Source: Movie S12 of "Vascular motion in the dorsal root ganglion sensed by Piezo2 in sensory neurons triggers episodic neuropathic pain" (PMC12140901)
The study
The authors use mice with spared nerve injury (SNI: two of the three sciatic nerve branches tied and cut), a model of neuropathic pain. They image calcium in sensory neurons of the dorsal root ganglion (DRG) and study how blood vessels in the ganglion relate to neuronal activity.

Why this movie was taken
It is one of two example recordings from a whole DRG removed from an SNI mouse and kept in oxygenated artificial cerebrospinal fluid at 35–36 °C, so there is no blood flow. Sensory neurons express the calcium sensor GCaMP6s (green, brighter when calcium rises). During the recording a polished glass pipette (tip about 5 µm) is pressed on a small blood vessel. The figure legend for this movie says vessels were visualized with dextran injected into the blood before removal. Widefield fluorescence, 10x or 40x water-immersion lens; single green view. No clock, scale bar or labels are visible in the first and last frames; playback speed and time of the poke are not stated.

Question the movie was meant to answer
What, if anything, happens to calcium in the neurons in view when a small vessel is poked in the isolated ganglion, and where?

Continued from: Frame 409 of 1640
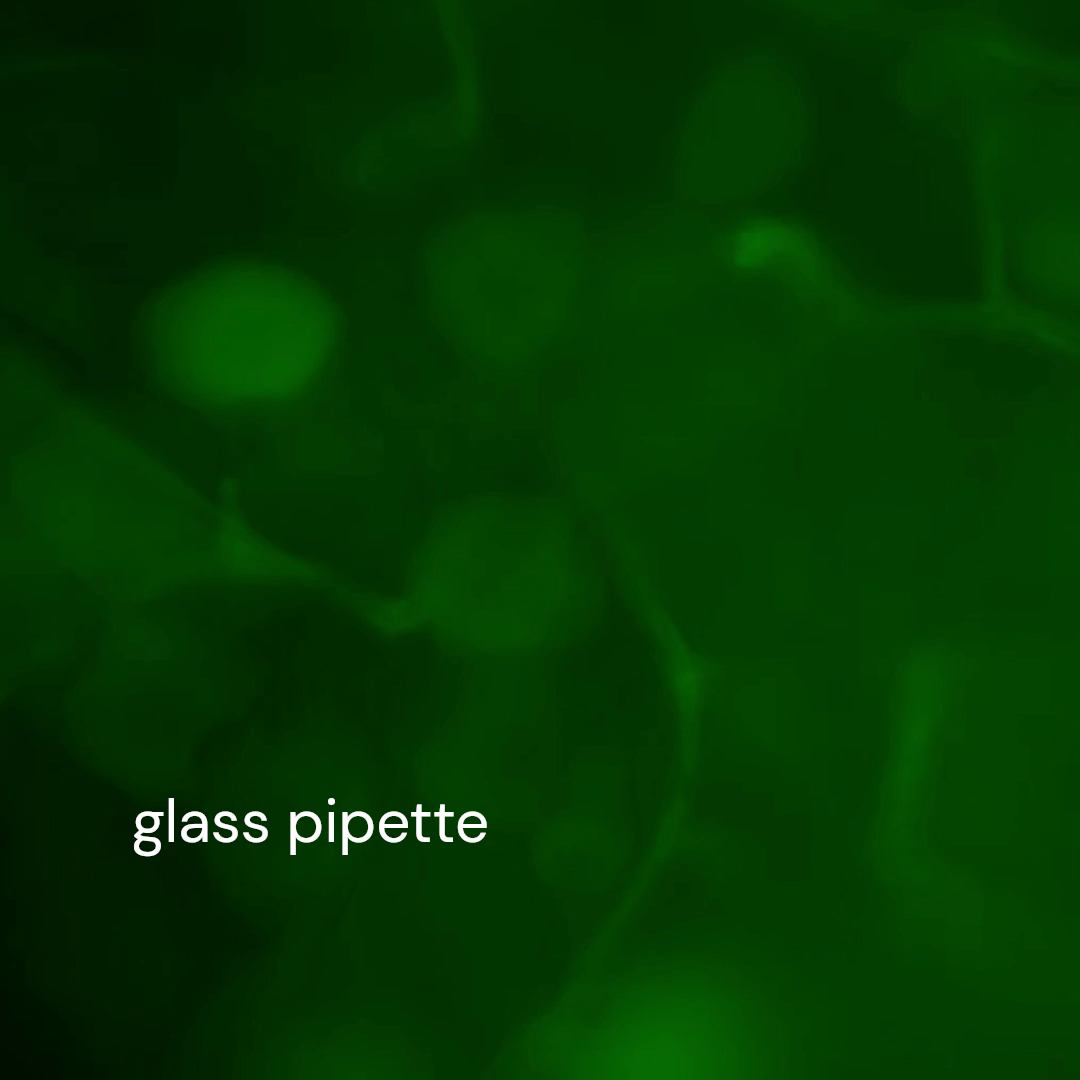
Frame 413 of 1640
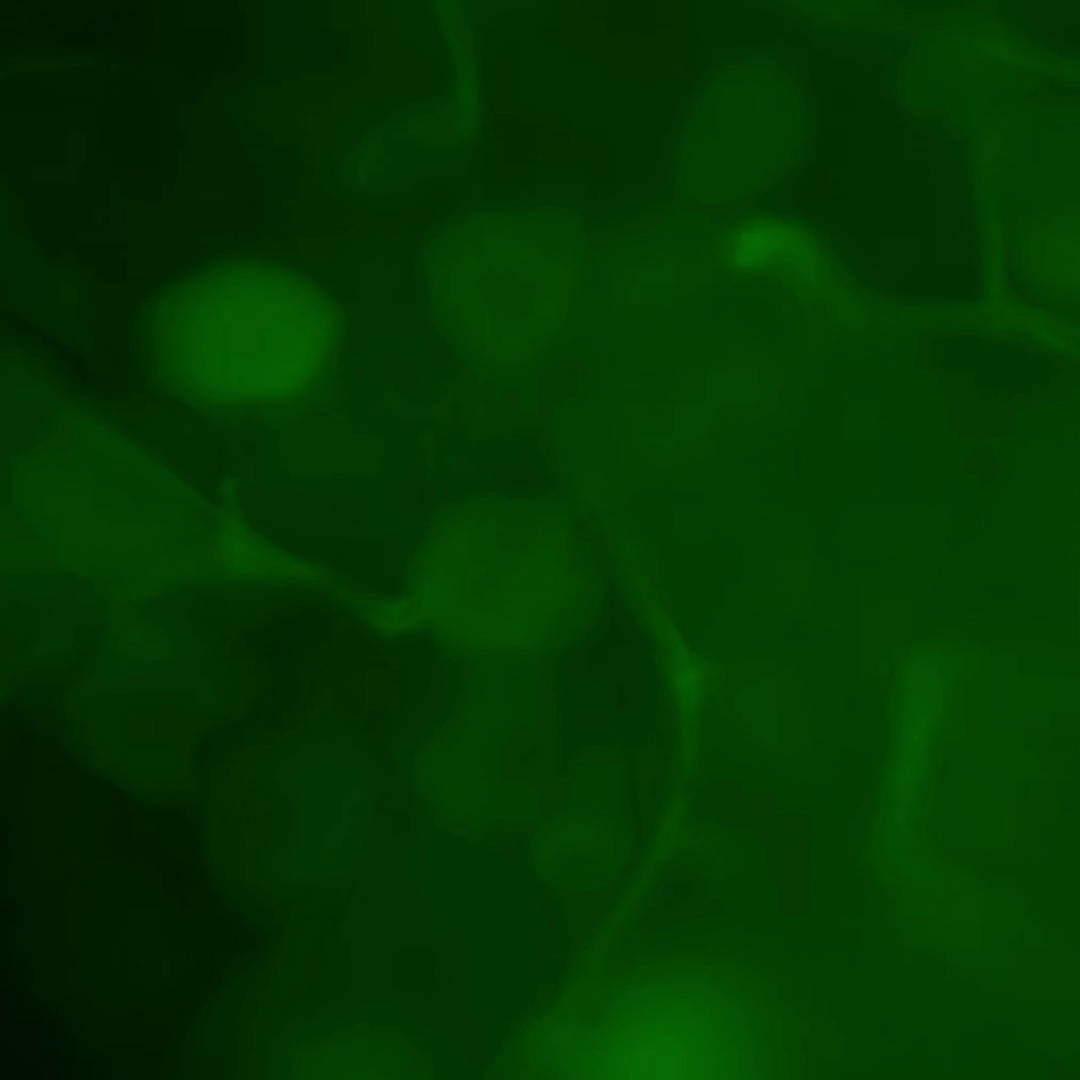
The neurons did not visibly change their calcium over these few frames. The large neuron at the end of the presumed target capillary keeps the modest GCaMP6s level it had just reached, neither climbing nor falling back. The bright neuron and the more distant somata also hold steady. The interval is too short to show whether this cell's small rise is a brief transient or a lasting step, especially with a slow sensor such as GCaMP6s.

The capillary stays continuous up to the neuron's edge, with no new bend or dextran leak, so there is no sign of fresh force on it. The authors' label has gone, uncovering a large, very dim soma below the capillary. This neuron is probably at resting calcium or simply out of focus, and it gives another nearby cell to compare if a response spreads.

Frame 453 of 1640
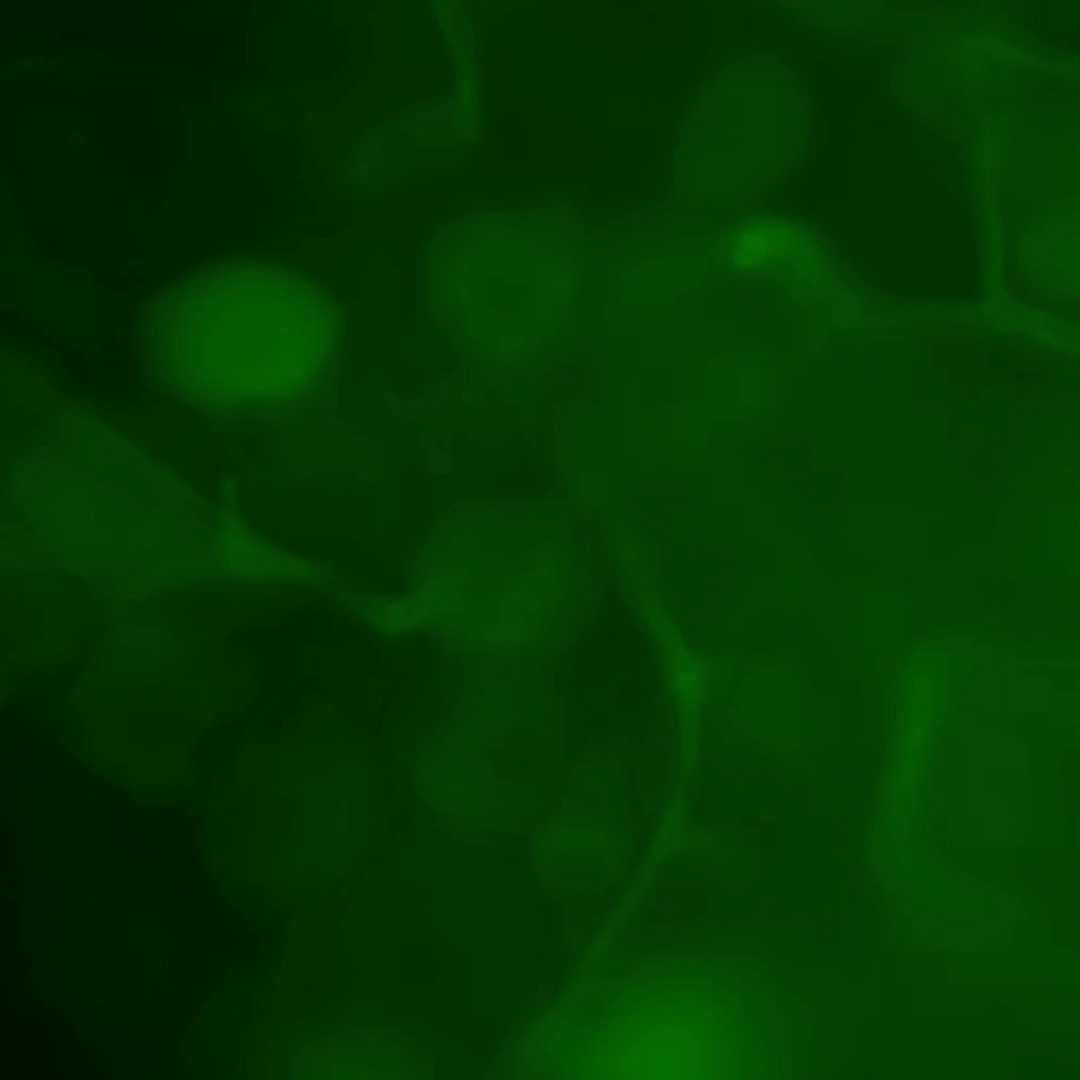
The large neuron at the end of the presumed target capillary is clearing a small calcium load, so its earlier rise was a brief transient rather than a lasting step. Its GCaMP6s signal fades gradually across the interval, losing most of what it had gained, and its border sinks back toward the surrounding haze, while the adjoining capillary, the long strand and the bright neuron keep their brightness and clarity. A gradual decline fits calcium pumping and reuptake, slowed further by the sensor's release of calcium.

The triangular soma stays level throughout, so this transient belongs to one cell and was not shared by that neighbour.

The pipette wall remains beside the capillary, without visible new bending or leak. The trigger is therefore unresolved: an after-effect of the earlier contact, an adapting response to steady contact, or spontaneous activity in injured ganglion could each explain it. No stronger or spreading response is visible.

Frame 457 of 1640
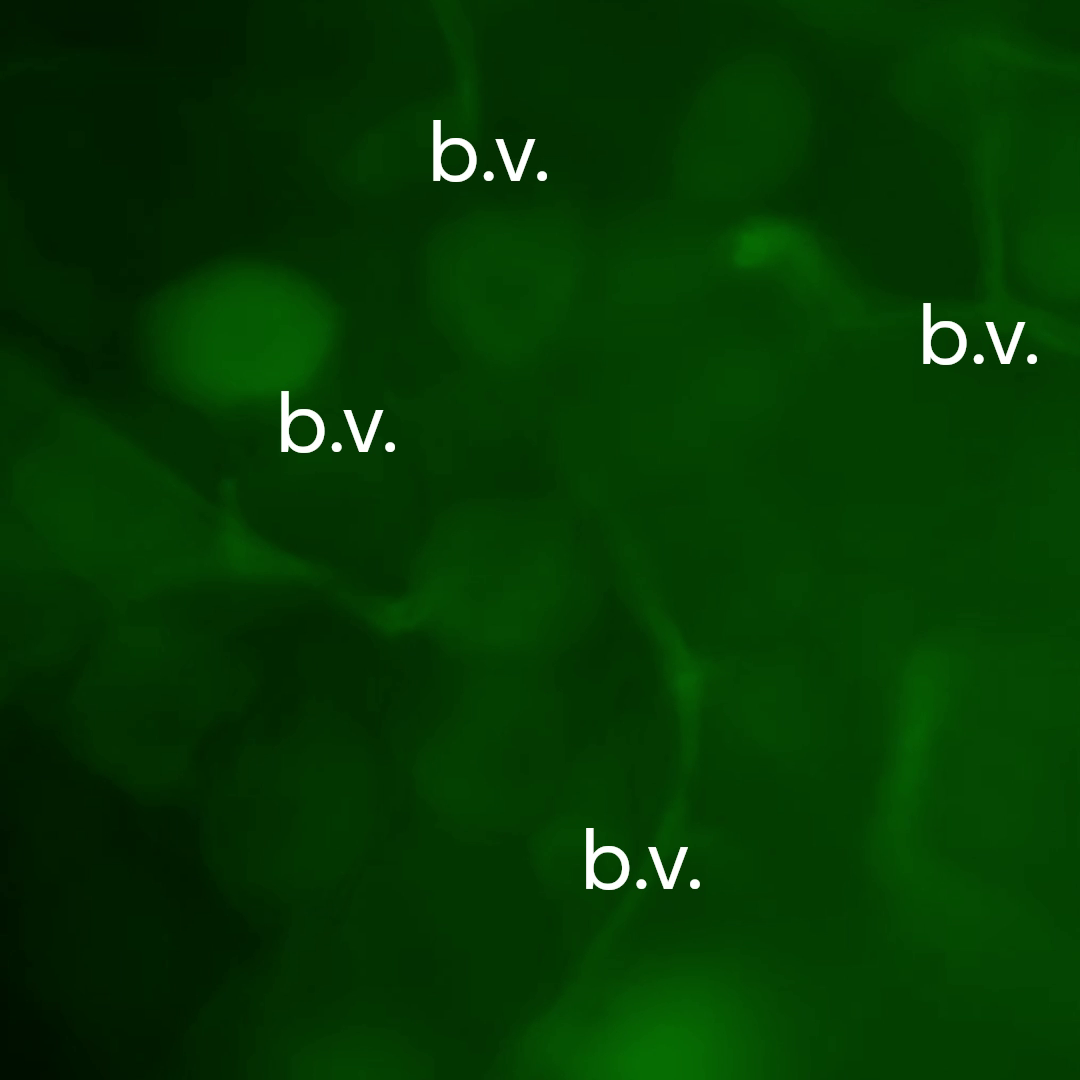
The neurons show no new calcium response over these few frames. The large neuron at the end of the target vessel stays at the low GCaMP6s level it had fallen back to, and the bright neuron and the other somata hold steady, so the small transient has neither rebounded nor spread.

What is new is the authors' "b.v." labels, placed beside the long strand, the short branched strand and two strands farther across the field. They settle the doubt I kept between capillaries and axons: these are blood vessels, and the pipette tip lies at one of them. Their signal should therefore come mainly from retained dextran rather than neuronal calcium, so a change in a vessel's brightness would point to displacement, focus or leak. The target vessel still runs unbroken to the large neuron's edge, a close contact through which local force or a released mediator could plausibly reach that cell. No fresh bending or leak is visible.

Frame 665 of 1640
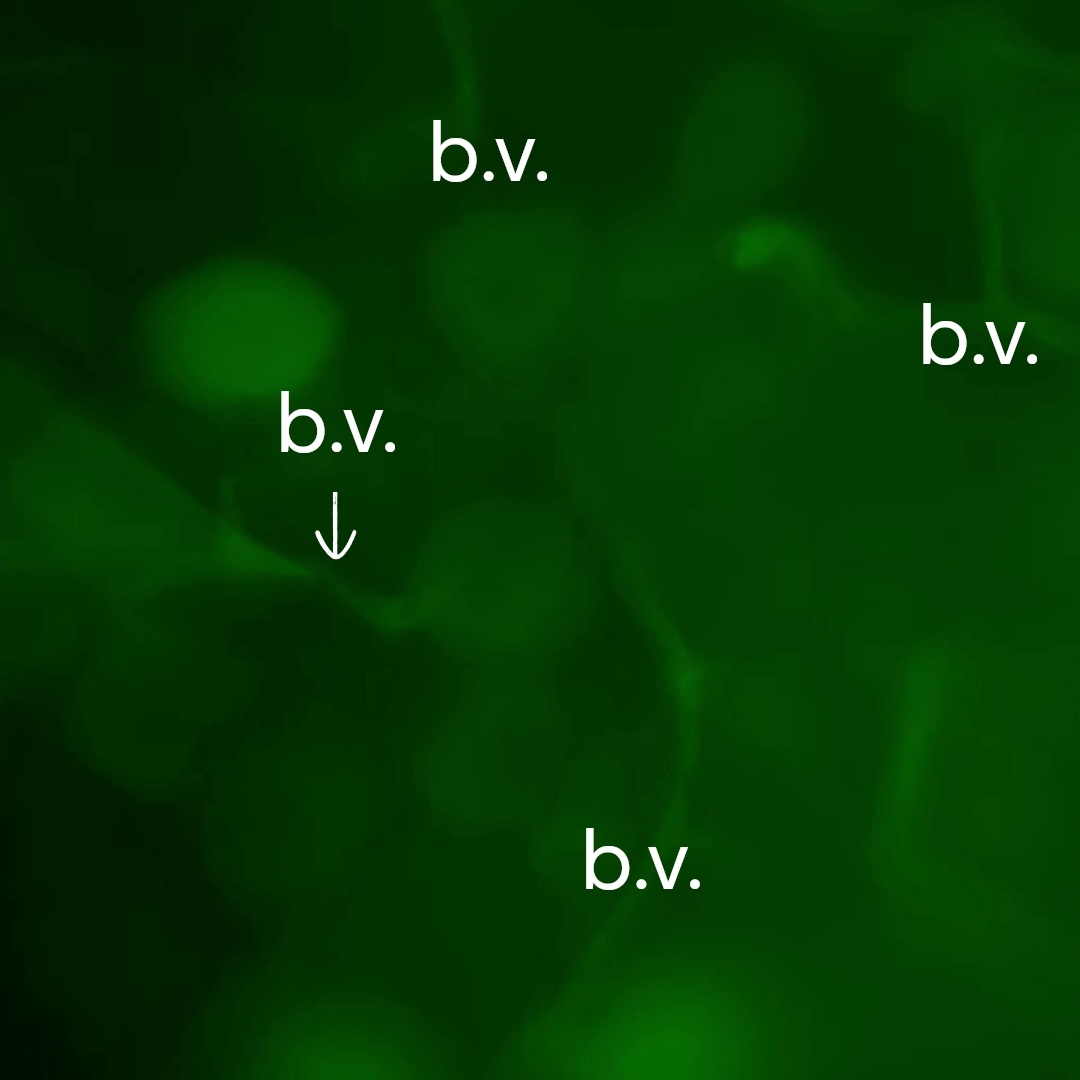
Two neurons answer the start of the clearest push on the target vessel with a brief calcium rise, and a distant neuron fires while the push is held. As the glass begins to move, the triangular soma brightens across its cytoplasm and dark centre, and the bright neuron and its vessel-facing flank rise with it. All are small changes, fading over some tens of frames, and the distant vessels stay equally sharp, so refocusing does not explain the onset.

The tip then lights up sharply, while the vessel's branch and the segment leading to the large neuron fade. More distant vessels change much less, so this is local, probably compression, displaced dextran or tissue pushed below focus; the glow itself is probably light gathered by the glass. The new arrow likely marks the poke site. Late in the interval the glow disappears and the vessel returns, continuous and without visible leak, so the deformation was reversible.

Before that release, a blurred soma at the edge of view, well beyond the target vessel, begins a smooth rise and keeps climbing to about a quarter above its start. The blurred soma beside it stays level, so this is calcium in one cell rather than a depth change. The large neuron touching the vessel stays at rest, so deformation alone, even close by, did not excite it during the push.

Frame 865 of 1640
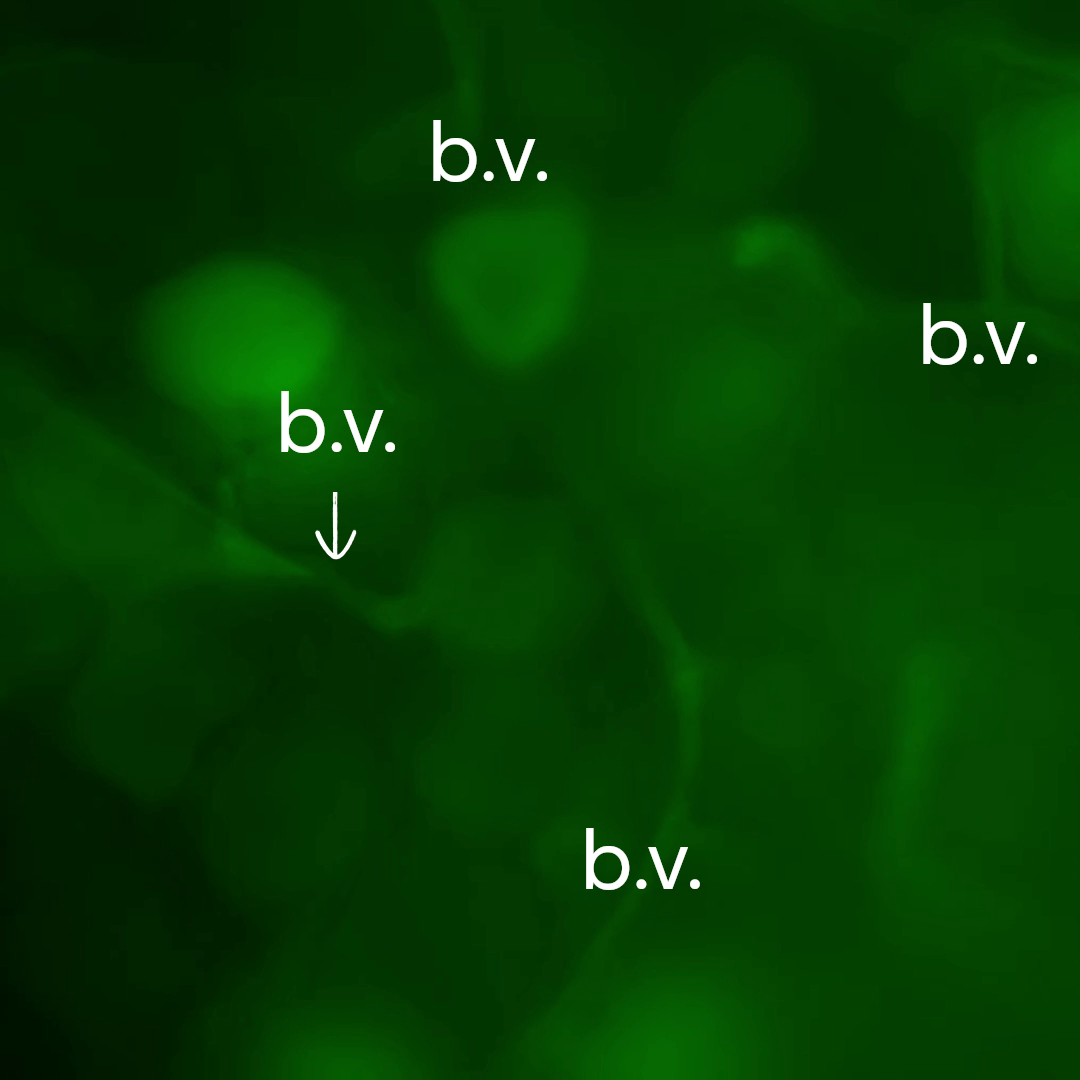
The neurons are now responding with clear calcium rises, one after another, after the pressure on the vessel had visibly eased. The large neuron touching the target vessel leads: its whole soma lights up in GCaMP6s, by about 40 per cent, then fades most of the way back, the fast rise and slower decay of a spike burst or brief calcium release. While it is still bright, a distant soma beside another vessel starts to rise, and the bright neuron begins a slow climb, most strongly on its vessel-facing flank, where a deeper active cell may overlap. Later a faint, deep soma beyond the triangular one lights up. Last, the triangular soma brightens around its dark nucleus, together with a blurred, deeper cell. The edge soma that had risen during the push sags, then climbs again.

The vessels stay steady and unbroken, so focus or dextran leak cannot explain this. A link to pressing is plausible, since the response may simply be delayed.

The distant soma rose well before the nearer triangular one, which argues against simple outward diffusion from the tip. Signalling along the vessel network is possible, as is spontaneous firing in injured ganglion; timing alone cannot decide.

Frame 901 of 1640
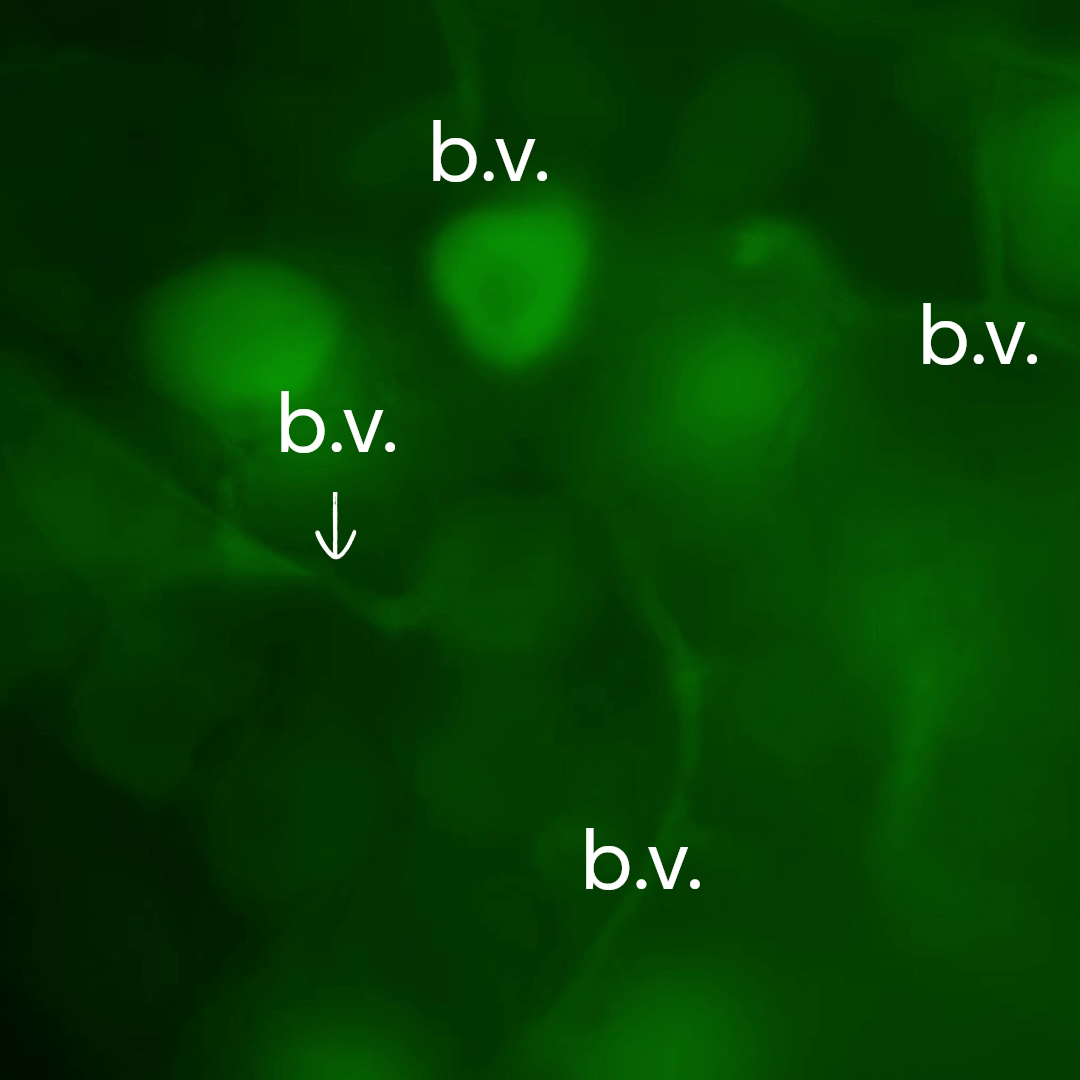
Calcium activity is still building in the late recruits, while only the first responder has recovered. The triangular soma rises quickly and then levels off at a high GCaMP6s signal around its darker nucleus, which suggests repeated firing or sustained calcium entry rather than one brief burst. The blurred, deeper neuron beside it climbs a little behind and is still bright at the end. A diffuse glow farther out, around a more distant strand, grows steadily over the same interval and is probably another deep soma. The bright neuron does not clear its load: it holds the level it had climbed to, so its calcium entry or firing probably continues. The large neuron touching the poked vessel stays near rest.

The vessels hold their shape and brightness, so neither refocusing nor a new push accounts for these rises. The triangular soma, the blurred neuron and the farther glow lie progressively farther out and brighten nearly together, as a shared drive, or a slow signal passed through glia, vessel cells or a released mediator, might produce. Because the distant edge soma rose earlier, no single outward wave fits, and independent spontaneous firing remains possible.

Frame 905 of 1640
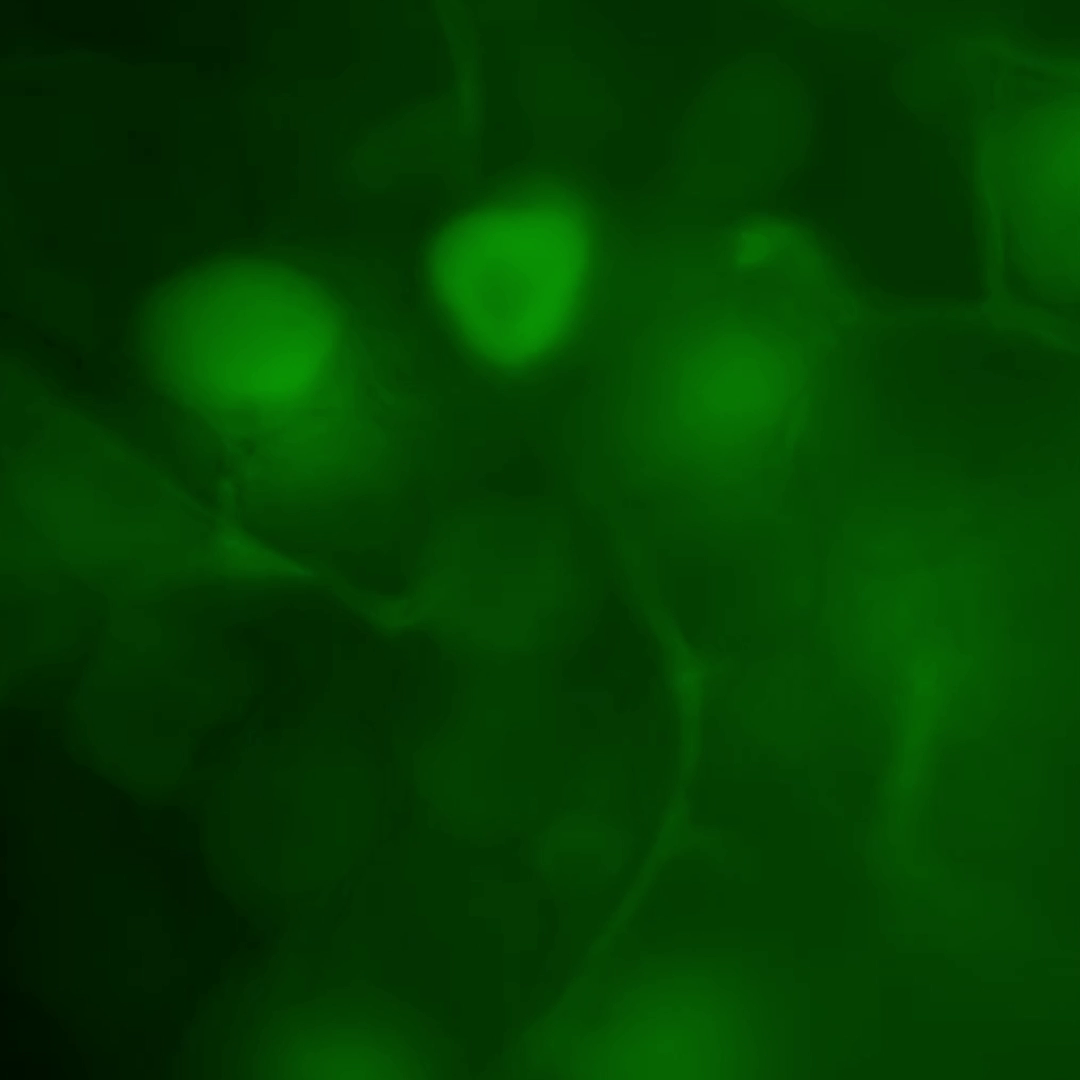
The neurons hold the calcium pattern they had just reached, with no new recruit and no visible recovery. The triangular soma stays on its high GCaMP6s plateau, the blurred neuron beside it remains bright, and the large neuron touching the poked vessel stays near rest. Over so few frames, this says only that nothing fast is under way; a slow sensor would hide brief changes in firing.

The removal of the labels does expose useful anatomy. A diffuse glow lies between the bright neuron and the poked vessel, outside the bright neuron's own border. This strengthens my suggestion that a deeper active cell contributes to that flank, although scattered light could add to it.

The hooked vessel near the blurred neuron can now be followed to the vessel beside the distant edge soma. That continuity offers a possible route linking those responders, but no connection back to the poked vessel is visible, so spread along vessels remains a guess.

